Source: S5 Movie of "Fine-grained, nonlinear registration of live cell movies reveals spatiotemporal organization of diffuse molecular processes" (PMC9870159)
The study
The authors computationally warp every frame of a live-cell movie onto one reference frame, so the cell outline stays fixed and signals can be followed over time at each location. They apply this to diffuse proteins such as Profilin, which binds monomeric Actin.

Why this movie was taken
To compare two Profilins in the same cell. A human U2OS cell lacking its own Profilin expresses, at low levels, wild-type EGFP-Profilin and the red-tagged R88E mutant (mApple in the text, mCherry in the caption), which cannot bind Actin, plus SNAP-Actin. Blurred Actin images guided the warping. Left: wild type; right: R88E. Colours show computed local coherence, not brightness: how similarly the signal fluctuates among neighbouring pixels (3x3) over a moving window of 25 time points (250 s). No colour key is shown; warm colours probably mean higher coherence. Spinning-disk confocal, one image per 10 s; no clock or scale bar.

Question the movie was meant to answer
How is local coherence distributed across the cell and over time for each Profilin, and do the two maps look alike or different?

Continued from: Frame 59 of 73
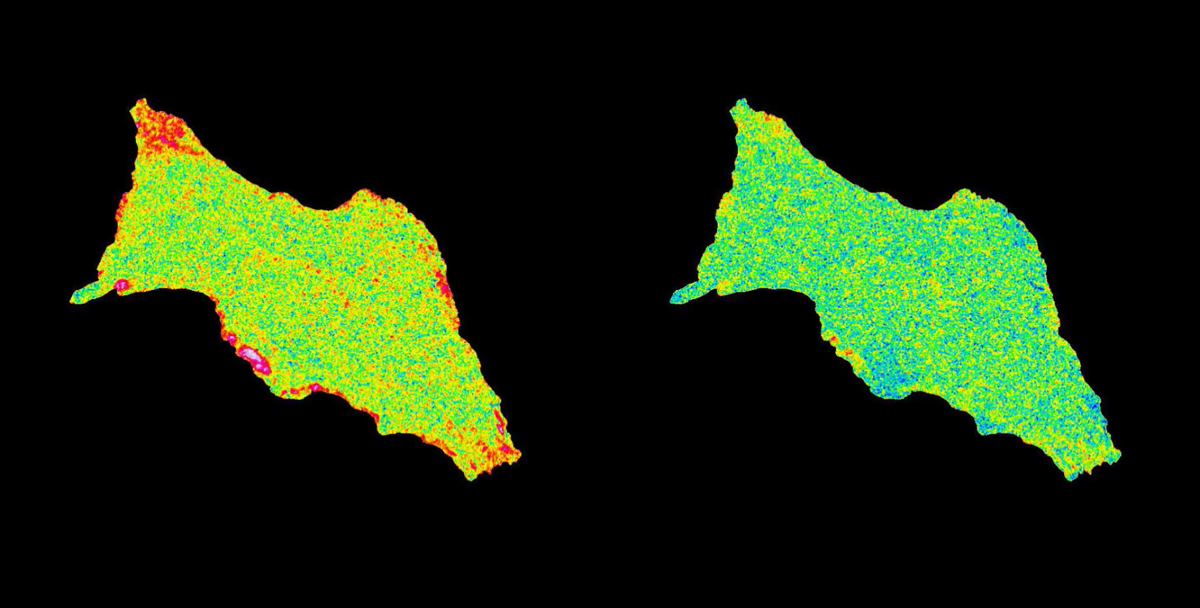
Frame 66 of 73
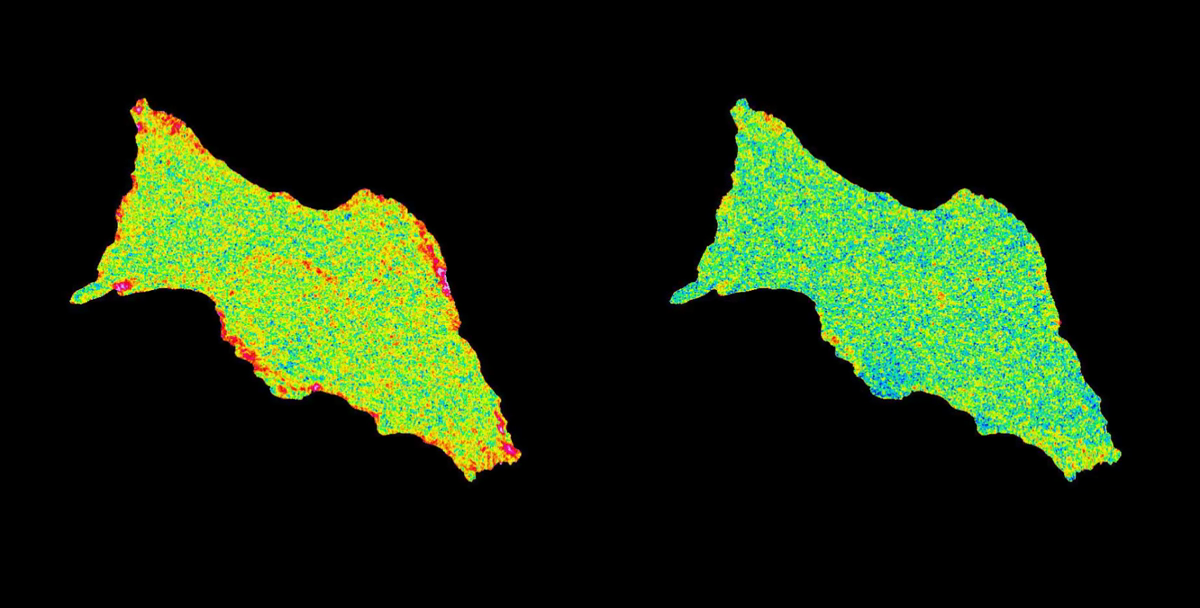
Wild-type Profilin's coordinated fluctuations rise on the flank below the opposite shoulder as they subside on the bulge. On the bulge, the near-maximal core shrinks over several maps to a weaker, broken strip, so its peak was transient. Below the shoulder, coherence builds into a continuous band with a near-maximal core. R88E rises there only about half as much, from a low level, and forms no matching band. This fits an Actin-dependent addition to a shared change, though mutant noise or residual edge misalignment could also explain the mismatch.

At the broad end's far corner, the inner patch weakens in both proteins and, in wild type, contracts toward the margin while the extreme rim regains small coherent spots. This weakens my idea of a single rearward-travelling ruffle and fits repeated local protrusion or ruffling better. The tapered tip's corner stays strong in wild type and edges up slightly in both proteins, while along the tip's side R88E remains low.

The wild-type arc in the cell body sharpens into a thin line, which supports a lasting structure, probably the nuclear border. R88E has only a small new cluster near its end.

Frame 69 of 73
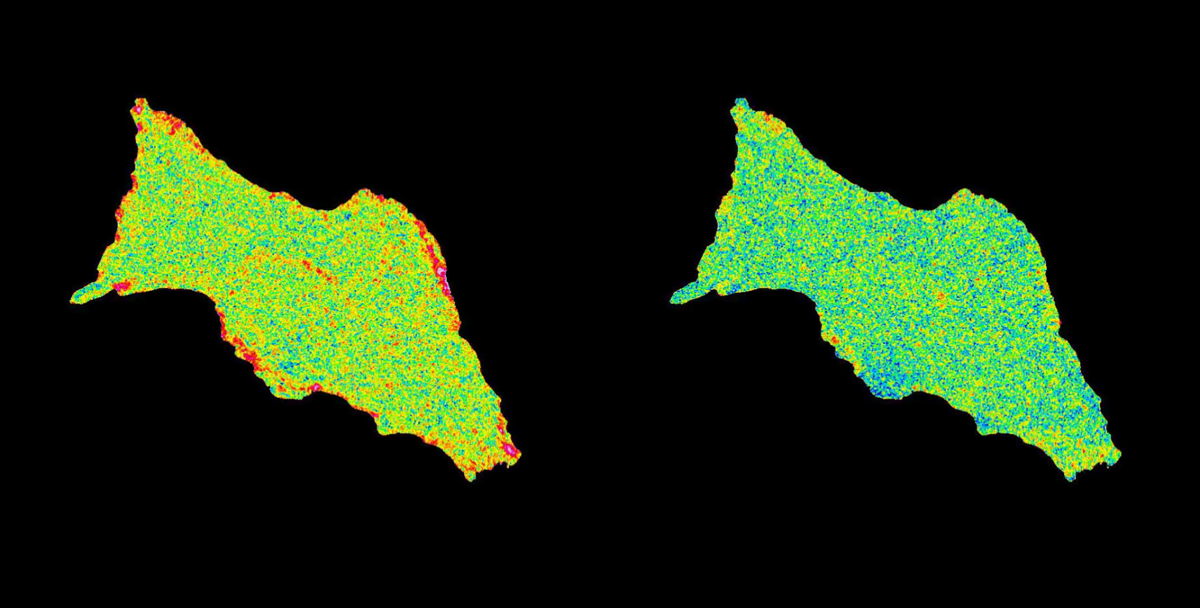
Wild-type Profilin largely keeps its pattern over these three steps, with two local losses. Its patch at the base of the narrow projection shrinks, and R88E's dimmer patch there weakens with it, which favours a cause common to both proteins. Coherence along the side of the tapered tip also drops to a thinner, broken strip, while the tip's corner stays near the top of the scale. Near the end of the recording the centred windows should only lose old time points and gain none, so in both places an earlier shared signal change has probably left the window. The tip's corner appears to fluctuate separately from its side, which again suggests episodic edge activity rather than a uniform response across the tip.

The band below the opposite shoulder and the wild-type arc in the cell body both hold, the arc becoming slightly more continuous. This persistence fits a nuclear border, although an Actin bundle is not excluded.

R88E still lacks a matching band or arc, keeps its small interior cluster, and stays low across the bulge's lowest lobe. The contrast remains compatible with Actin-dependent dynamics, though noise in the mutant channel could also suppress its coherence. Shorter windows probably coarsen the interior grain in both proteins.

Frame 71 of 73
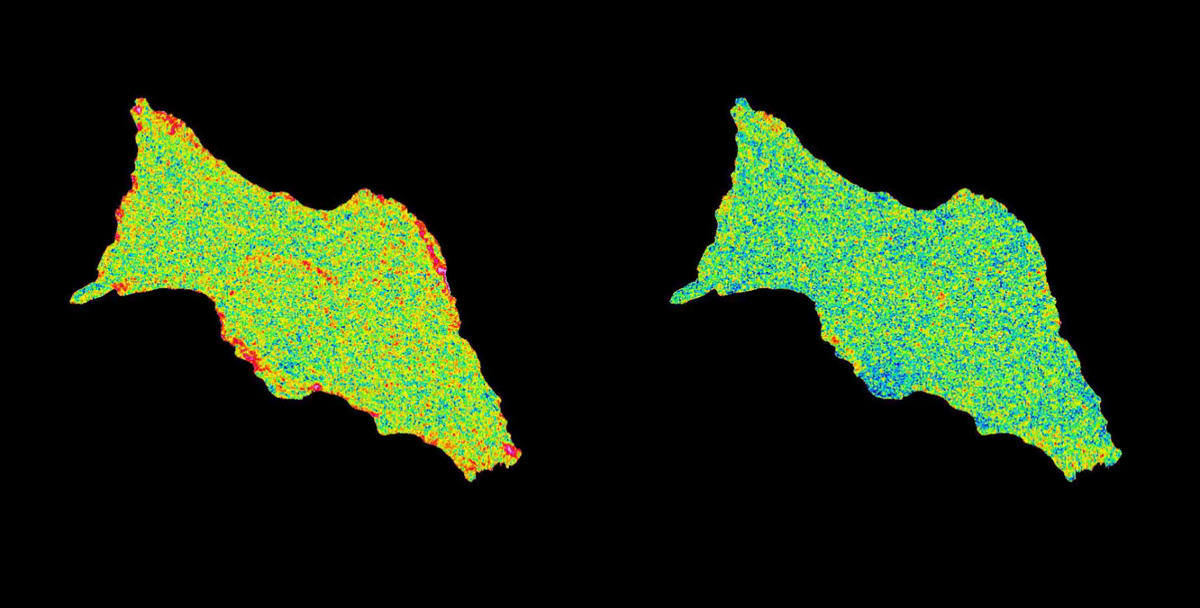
Both Profilins lose coordinated fluctuation at the base of the narrow projection: wild-type Profilin's compact patch shrinks over both steps to a weaker remnant, and R88E falls back to its interior level. If windows are centred and shortening at the end of the recording, no new time points enter now, so the fading probably means that the signal change which built this site has dropped out of the window. The rise and fall of both proteins together favour a passing change in thickness or shape at this site over an effect of Actin binding alone.

The strip along the tapered tip's side thins further while the corner beside it stays fairly strong, continuing the decline in the last note. Below the opposite shoulder, the wild-type band persists but narrows slightly toward its lower end.

The wild-type arc and R88E's small interior cluster both hold, as does R88E's low coherence in the bulge's lowest lobe. With almost all time points shared, this stability adds little evidence about Actin dependence.

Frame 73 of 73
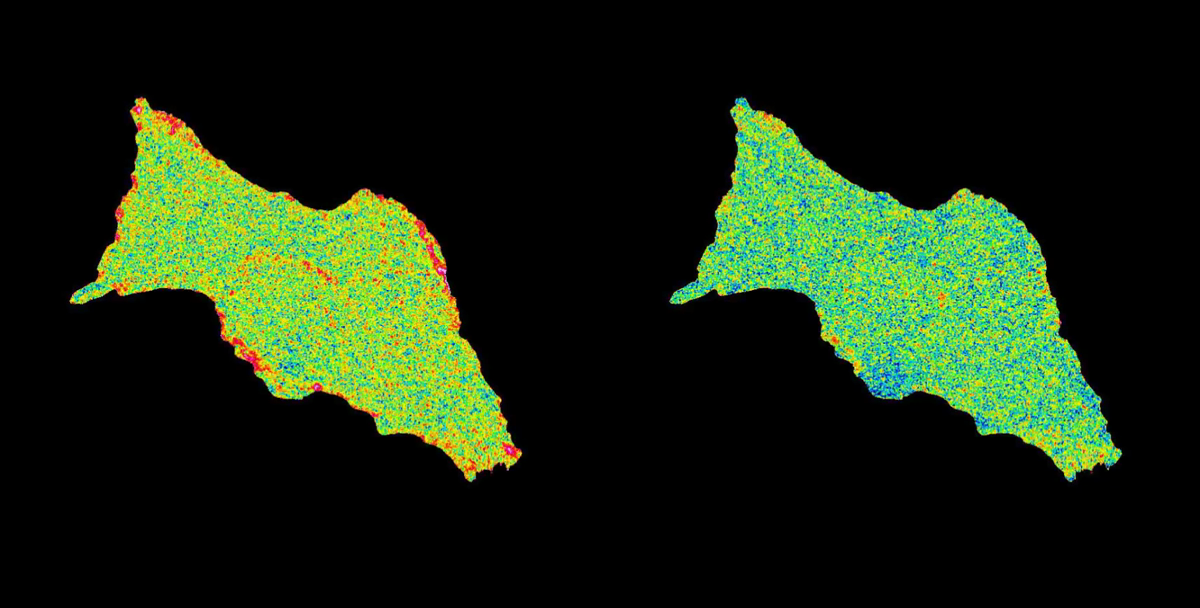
Wild-type Profilin continues to lose coordinated fluctuation at the base of the narrow projection, where the remnant weakens again, while R88E is already back at its interior level. Otherwise both proteins keep their patterns, as nested, shortening windows would predict: wild-type Profilin holds its bands on the bulge and below the opposite shoulder, its far-corner patches and its interior arc, while R88E keeps its small cluster and its low-coherence lobe.

Across the movie, both Profilins have their strongest patches at the margin, and most sites rose and fell in both: at matching stretches of margin their time courses correlate at about 0.7, against near zero for mismatched stretches. This suggests shared edge activity such as thickness changes, or common warping errors. Wild-type Profilin is more coherent almost throughout, only its margin as a whole clearly exceeds its interior, and it holds a band below the shoulder and a lasting arc that R88E lacks or shows only briefly. Actin binding may therefore strengthen and extend its coordinated dynamics, but a noisier mutant channel could produce much of the same contrast. The maps span only about three non-overlapping windows in one cell, so comparing brightness and noise, or swapping the tags, would be needed to decide.

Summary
Profilin binds Actin monomers and, through proline-rich partners, helps supply growing filaments. Both Profilins here share one cell, so edge movement and thickness affect them together, while only wild type binds Actin. Coherence shows where neighbouring signals rise and fall together, not where Profilin is abundant.

Times assume 10 s per map, counted from the first. The windows are probably centred on each image, as in the study's companion Profilin movie (S4), so the first and last dozen maps pool fewer images and look grainier. Wild-type Profilin was most coherent at discrete margin sites, which changed independently. The bulging flank strengthened by 80 s, shrank by 310 s, recovered around 490–580 s and weakened again by 650 s. The tapered tip faded by 140 s, peaked near 320 s and faded by 400 s. The broad end's far corner rose to about 260 s, dipped, then rose again and spread inward by 490–580 s. The base of the narrow projection peaked near 600 s and was fading by 680 s. A band below the opposite shoulder was strong from about 650 s to the end. R88E followed most of these changes from a lower level. Episodic protrusion or ruffling probably drives them, but the outline is warped, so edge movement is not directly visible.

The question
The movie answers this largely. Both Profilins have their most coherent patches at the margin, with a grainy, lower-coherence interior, but only wild type is clearly higher along the margin as a whole. The maps are alike in place and timing and different in strength. At matching stretches of margin the two time courses correlate at about 0.7, against near zero for mismatched stretches, and both respond at the bulge (frames 1 and 9), the tapered tip (frame 32), the far corner and the projection's base (frames 50–66). Wild-type Profilin is more coherent almost throughout, and holds a band below the shoulder (frames 66 and 73), activity along the tip's side (frames 59–66) and a lasting interior arc that R88E lacks or shows only weakly. Actin binding may contribute to this difference, but mutant-channel noise could produce much of it: in the companion movie the dimmest parts of the cell also have the lowest coherence. One cell and about three independent windows cannot settle the cause.

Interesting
1. The tapered tip lost, regained and again lost coherence in both proteins (frames 1–41). This could mean repeated protrusion, independent of Profilin's own Actin binding. Confidence is moderate, because the outline shifts there and warping errors could recur. Unwarped movies with an inert volume marker would test it.

2. Wild-type Profilin shows a faint interior arc that is clear by frame 32, persists through frames 50 and 59, and sharpens by frame 66; R88E shows a weaker, roughly parallel arc only around frames 28–37. It probably marks the nuclear border, because in the companion movie such arcs trace the edge of a Profilin-poor nucleus. I am confident the wild-type arc is real, fairly confident of its identity, and less sure of the R88E arc. A nuclear label would test it.

3. R88E's coherence falls across the bulge's lowest lobe from about 300 to 450 s and stays low to the end, although it had patches there initially. Wild-type Profilin declines there too, but less and later. The lobe may have thinned, leaving R88E too dim above noise, while Actin binding sustains wild-type coherence at nearby edges. Confidence is low. Thickness measurements, noise-matched intensities and swapped tags would test this.

